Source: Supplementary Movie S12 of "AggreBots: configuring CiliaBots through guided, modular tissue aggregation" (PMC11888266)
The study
The authors build small ciliated tissues from human airway basal stem cells. Spheroids of 500 cells (CiliaBot building blocks, CBBs) are merged in chosen arrangements and matured for 21-28 days, with cilia on the outer surface. CBBs come from non-diseased donors (ND; labelled H in the supplement) or from cells with CCDC39 mutations that make cilia immotile (PCD).

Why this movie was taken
It is the all-ND example of the three-CBB, triangle design, for comparison with hybrids containing PCD CBBs. One mature AggreBot is free in medium in a flat-bottom well, imaged by transmitted light at 5 frames per second. Left: plain video. Right: apparently the same video with the tracking overlay: a grey line traces the centroid position, and three green centroid-to-vertex segments, drawn every 30 s of recording, mark orientation; green denotes ND (motile-cilia) regions. These are computed graphics, not fluorescence. No clock or scale bar is visible; the playback speed is not stated for this movie.

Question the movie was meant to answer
How, if at all, do the position and orientation of an all-ND three-CBB AggreBot change over time?

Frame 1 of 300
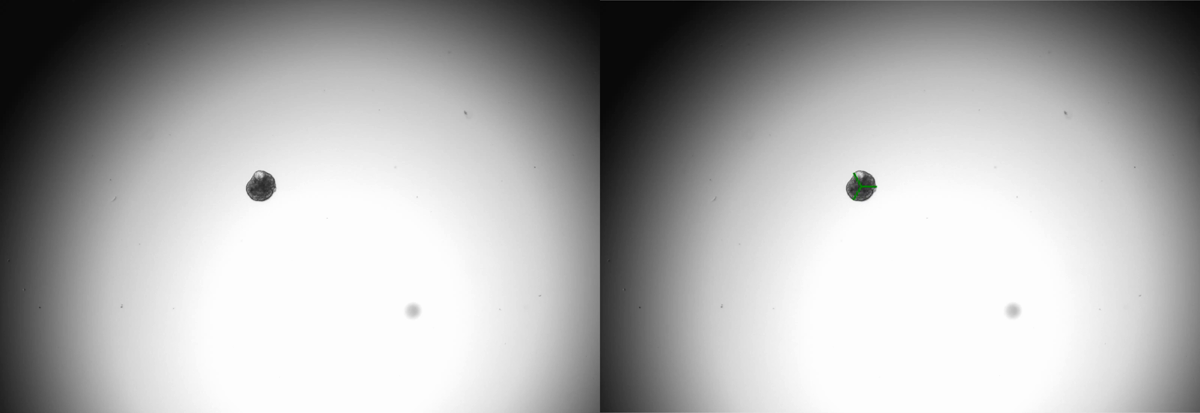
The AggreBot is a small living tissue built from human airway cells: three 500-cell spheroids merged in a triangle and matured until multiciliated cells face outward into the medium. In airway epithelium, dynein motors slide microtubule doublets within each cilium, and the resulting asymmetric beat pushes fluid along the surface. On a free body, the reaction to that push should move the tissue itself. Whether it travels, spins or stalls depends on how ciliary forces sum around the surface, because evenly spread or opposed forces cancel, while an imbalance gives net thrust or torque. All three building blocks here are non-diseased, so every region should carry motile cilia, and the movie asks what motion this gives without the immotile CCDC39-mutant patches used in the hybrids.

At the start, the three spheroids have compacted into one almost round body, with only a shallow indentation and a small bump on its rim hinting at the original lobes. Most of the tissue is dense enough to block light, but one pale pocket near the edge is probably thinner tissue or a fluid-filled cavity, and it gives a natural landmark for rotation. The overlay marks only the starting orientation, and individual cilia are not resolved, so this frame cannot yet show whether they are beating.

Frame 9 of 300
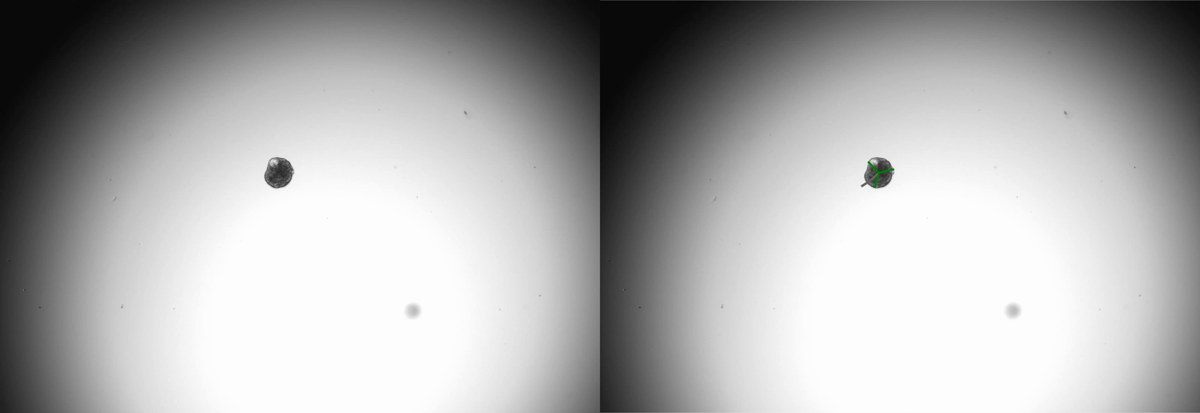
The AggreBot is already swimming, so the ciliary forces around it do not cancel. It moves about three-quarters of its own diameter at a nearly steady pace along an almost straight path, and the trace now emerges behind it. At this scale viscous drag should stop a passive body almost at once, so steady travel needs sustained push, most likely from beating cilia. Nearby specks stay put, which argues against a moving stage, although a gentle current in the medium could still contribute.

The tissue also turns slightly counterclockwise: the pale pocket and the rim bump both shift that way by roughly 10 to 20 degrees, while the outline holds its shape. It therefore moves as a rigid body rather than crawling or contracting. Thrust combined with a small torque suggests uneven ciliary coverage or beat direction, even with all three building blocks non-diseased. If both persist, the path should bend into an arc.

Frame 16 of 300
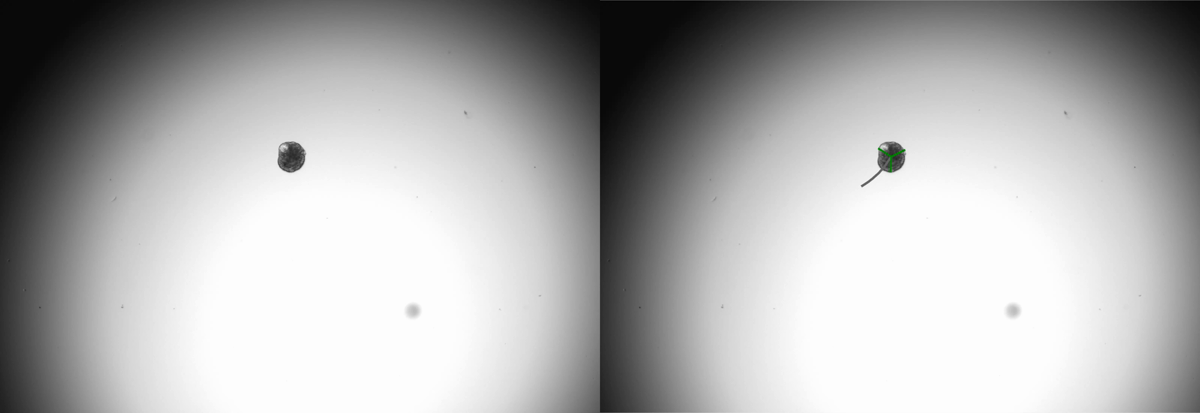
The AggreBot's path now bends into the arc expected from steady thrust combined with a small, persistent torque. It covers about another 0.7 of its own diameter, at a pace similar to or slightly faster than before, while its heading swings counterclockwise by roughly 15 degrees and the trace becomes visibly curved. The pale pocket and rim bump turn the same way by a similar amount, so the direction of travel appears locked to the body.

That coupling favours thrust from ciliated regions fixed on the tissue surface, whose net push rotates as the tissue rotates. A passing current would not naturally follow the body's orientation, so drift becomes a weaker explanation, though a swirling flow is not fully excluded. The outline and internal landmarks stay constant, which suggests the tissue turns mostly in the plane of the well floor without tumbling. If this balance of thrust and torque holds, the AggreBot should trace a loop several body diameters wide.

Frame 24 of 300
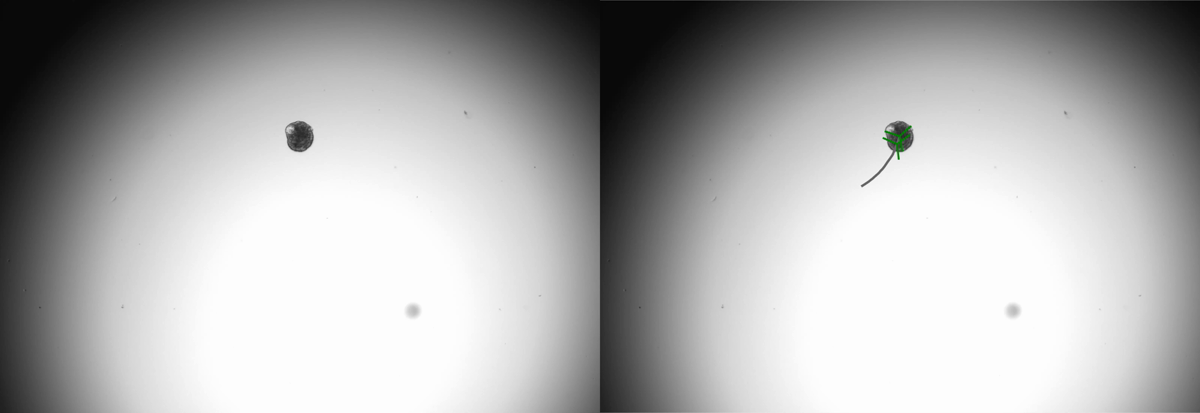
The AggreBot keeps swimming along the same bending arc, so its balance of thrust and torque is holding. It covers about another 0.75 of its diameter, nearly evenly from frame to frame, and its heading swings roughly 15 to 20 degrees further counterclockwise. The pale pocket and rim bump turn about 10 to 15 degrees the same way, so direction of travel still roughly follows the body.

This smoothness fits the averaged push of many cilia. Their beat cycle in airway epithelium takes a fraction of a second, too fast to show here as surges. The lasting bias probably comes from where ciliated cells lie and which way they beat, which would change little on this timescale.

A newly stamped orientation mark now lags slightly behind the moving tissue. If it is the first 30-second mark, the AggreBot has averaged about one diameter per 15 seconds. Its present curvature would give a loop about five or six diameters wide.

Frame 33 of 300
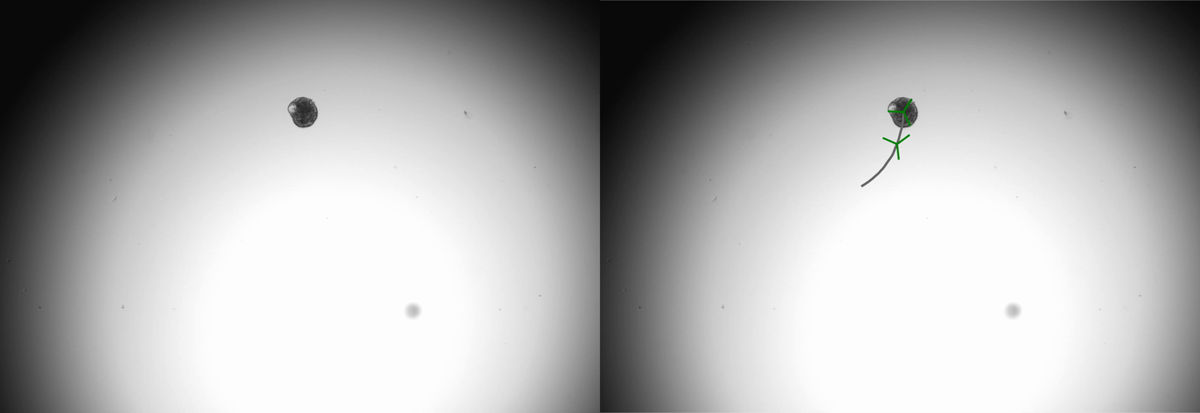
The AggreBot holds the same ciliary programme, steady thrust plus a weak counterclockwise torque. It advances about 0.8 of its diameter in even steps, and its heading swings roughly another 15 degrees. The newly stamped overlay shows the body turned by a similar amount since the orientation mark left behind on the path. This curvature still points to a loop about six diameters wide, and if that mark is the 30-second one, a full turn would take roughly five minutes.

The pale pocket and the notch beside it stay on the leading flank, on the inside of the curve. A swimmer turns toward its less strongly propelled side, so cilia on this flank may be sparser, differently aligned or less effective than those opposite. That is a guess, because the cilia are unresolved and the pocket could be an unrelated internal feature. Its constant place relative to the heading does support a propulsive asymmetry built into the tissue.

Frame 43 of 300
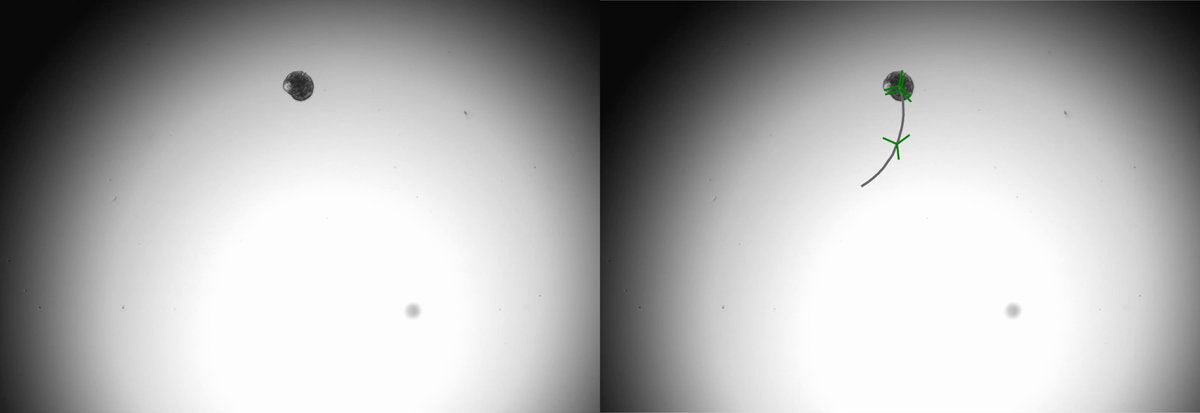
The AggreBot's propulsion keeps its balance. It swims about 0.85 of its diameter over a slightly longer interval, so its pace is essentially unchanged. Its heading swings about another 20 degrees counterclockwise, and the pale pocket and rim bump turn by the same amount. The unchanged outline and visible landmarks again argue against tumbling.

The overlay on the tissue appears to gain another orientation mark, about as far along the path from the first as that one was from the start. That regular spacing supports reading them as 30-second marks, so speed averages about 1.7 diameters per 30 seconds. At this turning rate a full turn would take four and a half to five minutes.

The pale pocket lies nearer the inner side of the curve than its leading edge, refining my earlier description. Weaker propulsion there could still provide the torque, but so could stronger or better-aligned beating opposite; this movie cannot separate them. Either way, matching non-diseased building blocks evidently need not produce symmetric thrust, probably because cilia differ in coverage or alignment across the surface.

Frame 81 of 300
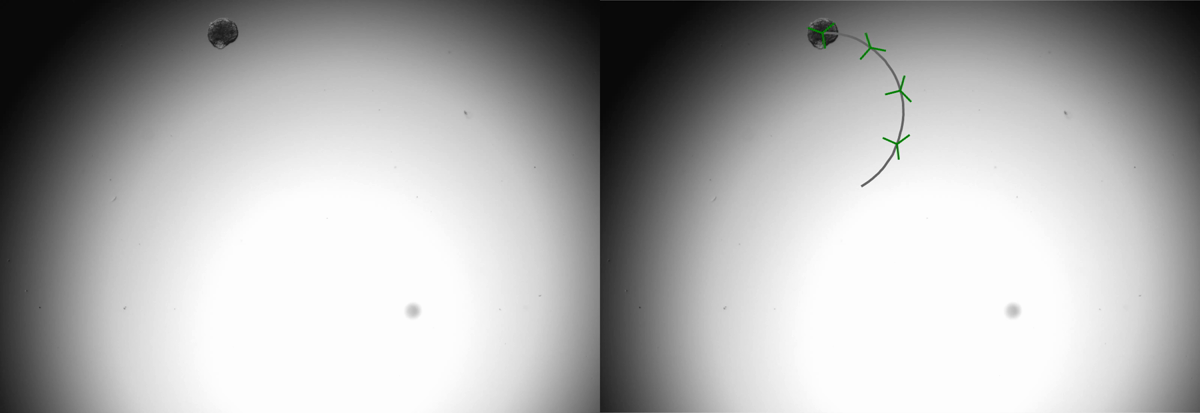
The AggreBot's cilia keep delivering nearly the same thrust and torque over a much longer stretch, about three body diameters of near-even steps with no pause or surge. Its heading swings roughly 75 degrees counterclockwise and the pale pocket turns by almost the same amount, staying on the inner flank of the curve. Since the start, the direction of travel has turned about 155 degrees, so the tissue now moves largely opposite to its first heading. A uniform current could not do that, and even a swirling one would have to match the body's rotation.

Successive orientation marks are nearly evenly spaced and each is turned about 35 to 40 degrees, which keeps the estimate of a full turn between four and a half and five minutes. Only toward the end does the pace ease slightly, from about 1.7 to 1.6 diameters per 30 seconds. Such constancy probably reflects many independently beating cilia averaged over a fixed layout, rather than regions switching on and off. The pocket looks fainter here, but it projects as far from the rim as before, so the dimmer, more oblique light explains this better than a tilt of the tissue.

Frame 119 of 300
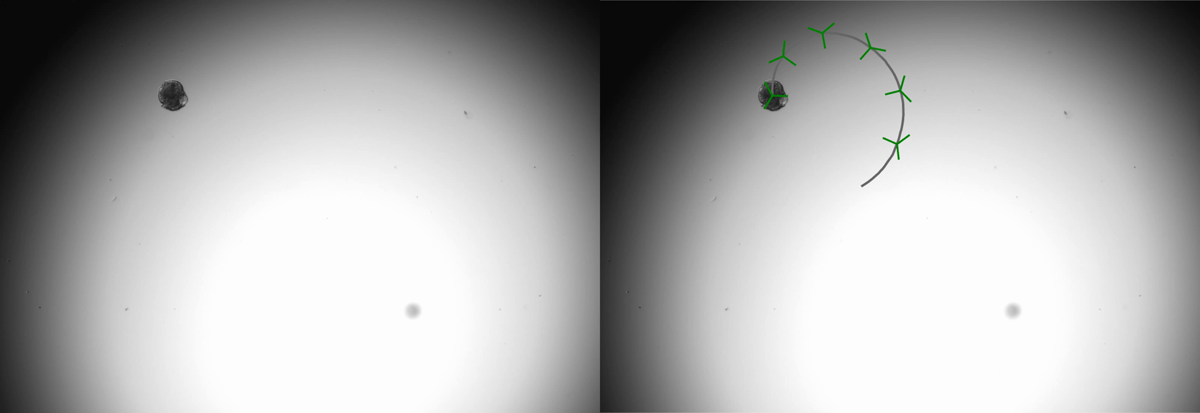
The AggreBot still spins at the same rate but swims more slowly, and that tightens its loop. The pale pocket and rim bump turn about 75 to 80 degrees, close to 40 degrees per 30 seconds as before, so the torque on the tissue looks unchanged. Speed falls from about 1.7 to 1.5 diameters per 30 seconds, and the tissue covers just under three diameters. Turning at the same rate while advancing less bends the path more sharply.

The heading swings about 90 degrees, slightly ahead of the body, so the direction of travel also slips by roughly 10 degrees relative to the pocket, which now sits a little farther forward. If this persisted, the loop would be under four diameters wide and take just under four minutes.

A loss of net forward push without a loss of torque could come from a weak current opposing this leg, altered contact with the well floor, or a modest change in some cilia. A current would slow and deflect the tissue without needing to spin it, so it fits well, but the movie does not report flow at the body. The motion remains smooth, so nothing suggests an abrupt loss of beating.

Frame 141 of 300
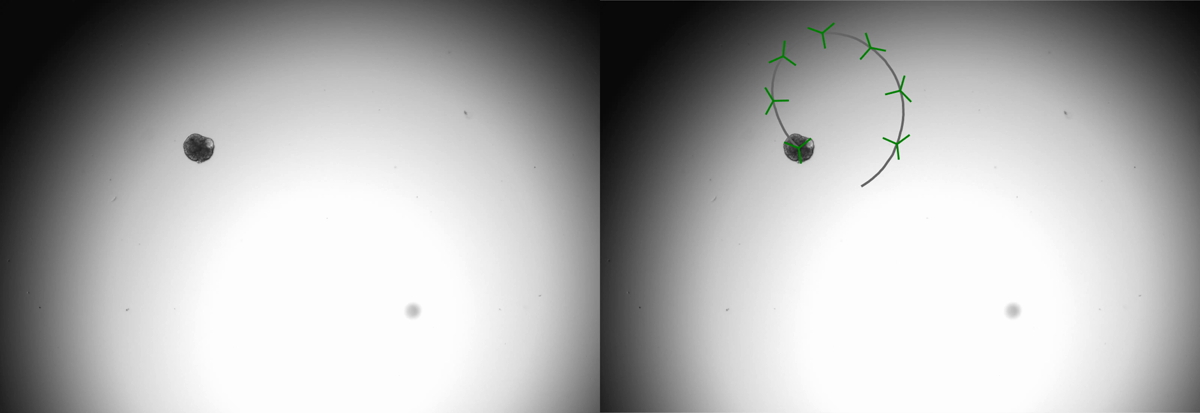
The AggreBot's tighter turn was temporary: its speed recovers to about 1.7 diameters per 30 seconds and the arc opens again, so nothing suggests a lasting loss of ciliary thrust. It covers nearly two diameters in even steps while its heading swings about 40 degrees counterclockwise and the pale pocket and ragged rim bump turn about 45. Body spin is the same as on the slow leg, so only translation has changed. The present curvature gives a loop roughly five diameters wide and a full turn in about four and a half minutes.

The loss and return of speed without a change of spin fits a weak current that opposed the last leg, since the tissue has now turned away from that direction. A passing change in floor contact or beating remains possible. The pocket looks larger again only because the light is brighter here.

The tissue also passes over a small speck, which shifts about a seventh of a body diameter in the direction of travel and then resumes a much slower creep. The AggreBot therefore drags or pushes nearby material as it swims, probably close to the well floor.

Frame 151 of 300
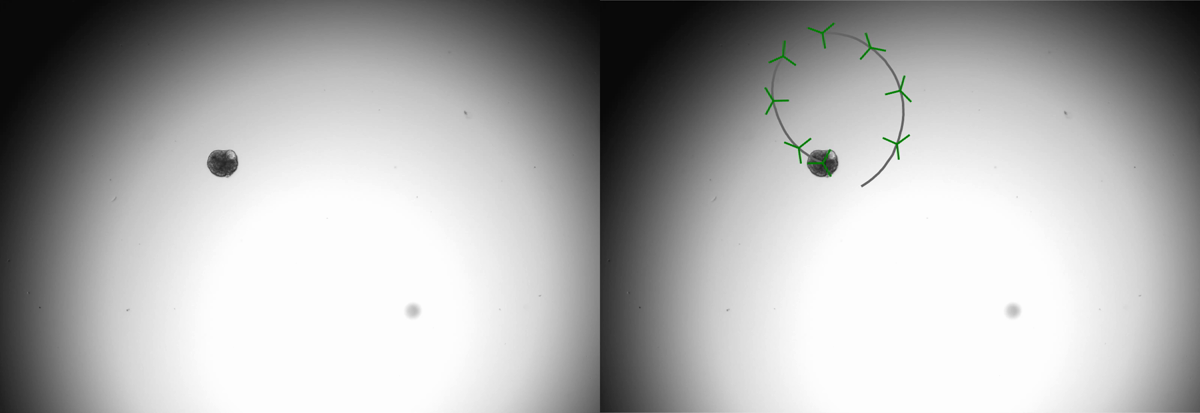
The AggreBot is closing its first loop, still swimming with steady thrust and a weak counterclockwise torque. It covers about 0.9 of its diameter, close to its early pace, as its heading, the pale pocket and the rim bump all turn by roughly 20 degrees. This matched rotation supports a net push fixed to the tissue, and nothing suggests that the tighter turn seen earlier is returning.

The heading has now turned about 300 degrees since the start, and the tissue points almost toward its starting place, about one and a half diameters away. A sizeable uniform current would have stretched the loop into an open, drifting path, so near-closure implies that any such drift is small. The loop measures only about four to five diameters across, so my early estimate of six was too large. Ciliary layout probably sets this curvature, with tilt or floor contact adding modest variation.

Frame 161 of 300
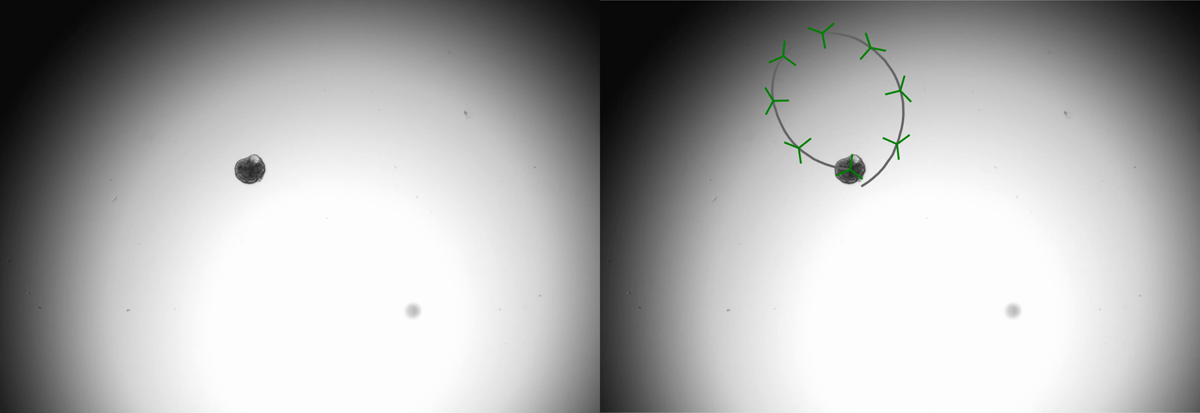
The AggreBot keeps up its steady ciliary thrust and torque, swimming another 0.9 of its diameter at the same pace along an arc of unchanged curvature. The heading turns about 20 degrees counterclockwise, and the pale pocket and rim bump turn by the same amount, so thrust still looks fixed to the body.

The pocket forms a rounded lobe on the rim, projecting about as far as it did in the first frames, so the tissue shows no sign of having rolled. A thin-walled, fluid-filled cavity would look like this, and airway spheroids with cilia on the outside can enclose a partly fluid-filled lumen [PMC5364668], but its identity here is a guess.

The tissue now lies just inside its starting point and overlaps it, but its heading still needs about 35 degrees to match the first one. The loop therefore nearly closes in position but not in orientation. The AggreBot will probably cross its early track at an angle, beginning an offset second loop rather than retracing the first.

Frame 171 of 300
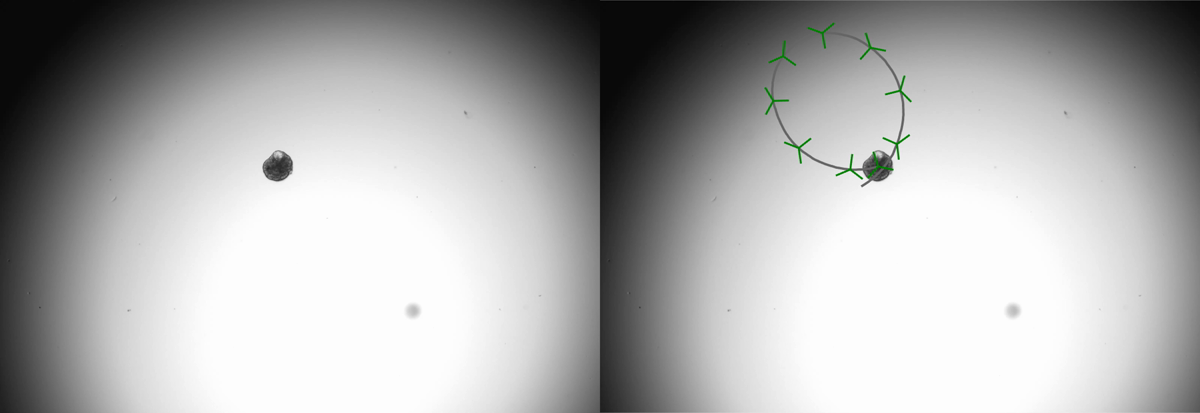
The AggreBot returns to its own early track after one loop, and its cilia still deliver the thrust they had at the start. It swims another 0.9 of its diameter in even steps, and its centre now lies almost on the path it first took. Roughly 170 frames have elapsed at about 20 frames per 30-second mark, so the circuit took a little over four minutes.

The heading turns about 20 degrees counterclockwise, and the pale pocket and rim bump turn by the same amount within what can be measured. Direction of travel therefore stays locked to the body. The pocket stays in profile as a lobe on the inner flank, with no sign of roll.

As predicted, the tissue meets the old track obliquely, by roughly 30 degrees, and shows no slowing or deflection there. That gives no sign that residual flow or secreted material along its earlier path steers it; thrust fixed to the body remains the better explanation.

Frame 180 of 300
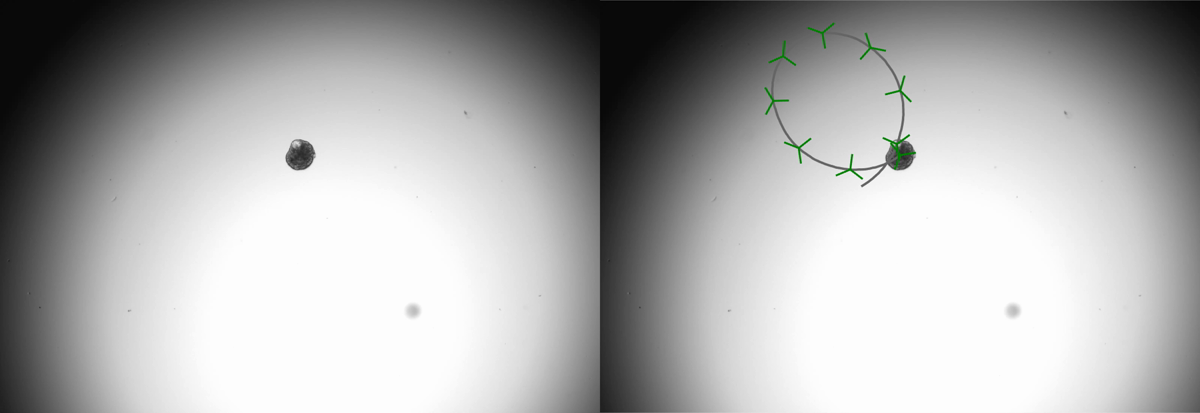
The AggreBot crosses its old track and moves outside the first loop, with its cilia still giving the same smooth thrust. It covers about 0.8 of its diameter in even steps, and its centre now lies roughly a quarter-diameter beyond the earlier path. The heading and the landmarks on the body both turn about 20 degrees counterclockwise, so travel and body stay locked together, and the heading now completes its first full turn, a little over four minutes after the start.

The crossing offers a useful test: the tissue passes almost the same place as before but travels in a distinctly different direction. A stationary swirl in the well should carry it the same way each time, so thrust set by the body's own orientation is favoured, although a changing flow is not excluded. The pocket stays on the inner flank and remains near profile, with no clear sign of tumbling. With this torque, the second loop should be displaced from the first while keeping the same handedness.

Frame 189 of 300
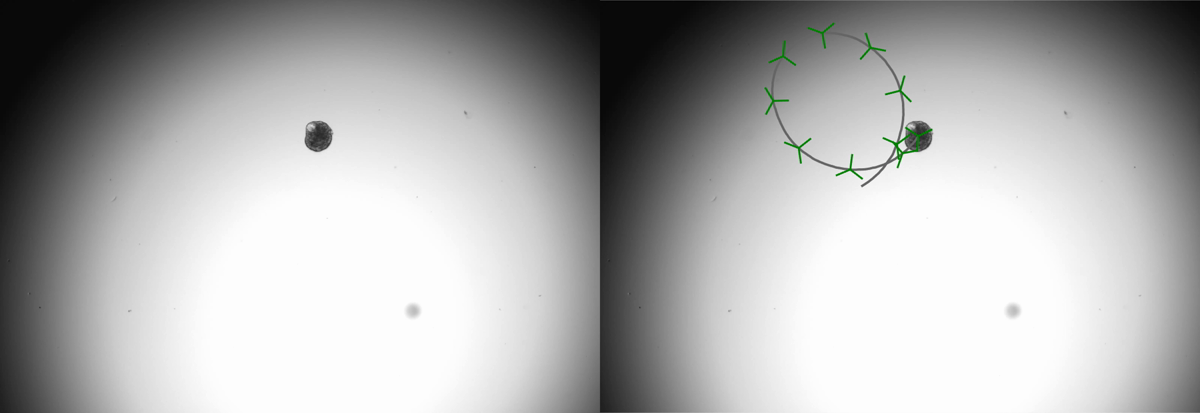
The AggreBot moves into its second loop, driven by the same ciliary thrust and torque. It advances another 0.85 of its diameter in even steps, while its heading, the pale pocket and the rim bump all turn about 20 degrees counterclockwise. The tissue last held this heading a little over four minutes ago, near frame 15, and the body also shows the same orientation now as then. That close match over a full turn supports thrust fixed to the body.

Constant body-fixed thrust and torque should have closed the circle, yet at this matched heading the tissue lies a little over one diameter from its earlier position. The gap points roughly opposite to the leg on which it swam more slowly, so that shortfall could account for the displaced loop. A weak drift, under a tenth of swimming speed, would explain both the slow leg and the gap. Altered floor contact or a passing change in beating remains an alternative; cilia need not have changed their beat.

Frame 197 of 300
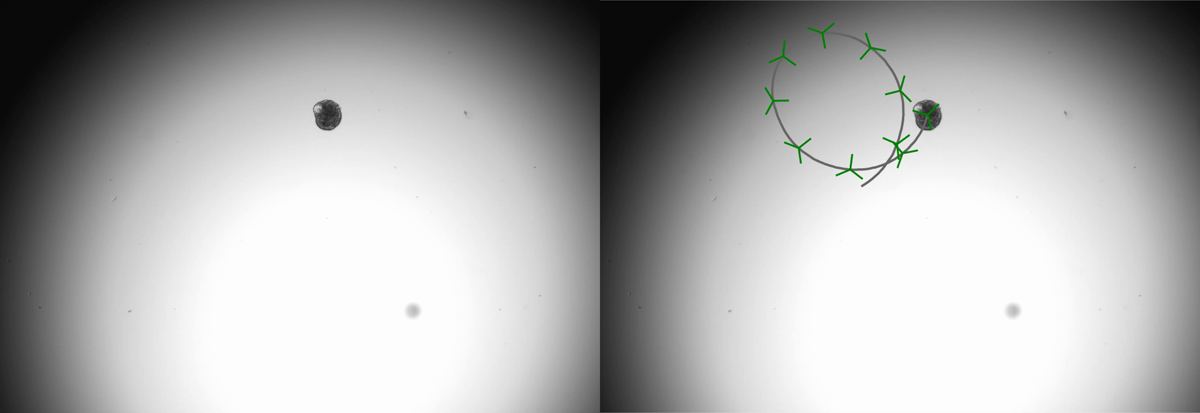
The AggreBot continues its second loop with ciliary thrust and torque like those of the first. It advances about 0.75 of its diameter in even steps over a slightly shorter interval, so its pace is unchanged or marginally higher. Its heading, the pale pocket and the rim bump all turn about 18 degrees counterclockwise. The pocket keeps its lobed profile on the inner flank, with no sign of tumbling.

The tissue now travels just under one diameter outside its earlier track, bending the same way, so the turning bias goes with the body and not the place. Matched by heading, the second loop is still offset by about one diameter, slightly less than a moment ago, so the gap between loops is not growing here. Spread over the four-minute circuit, that offset equals about 7 percent of the distance swum. A weak drift of that size, or a loss of distance on the first loop's slow leg alone, would suffice.

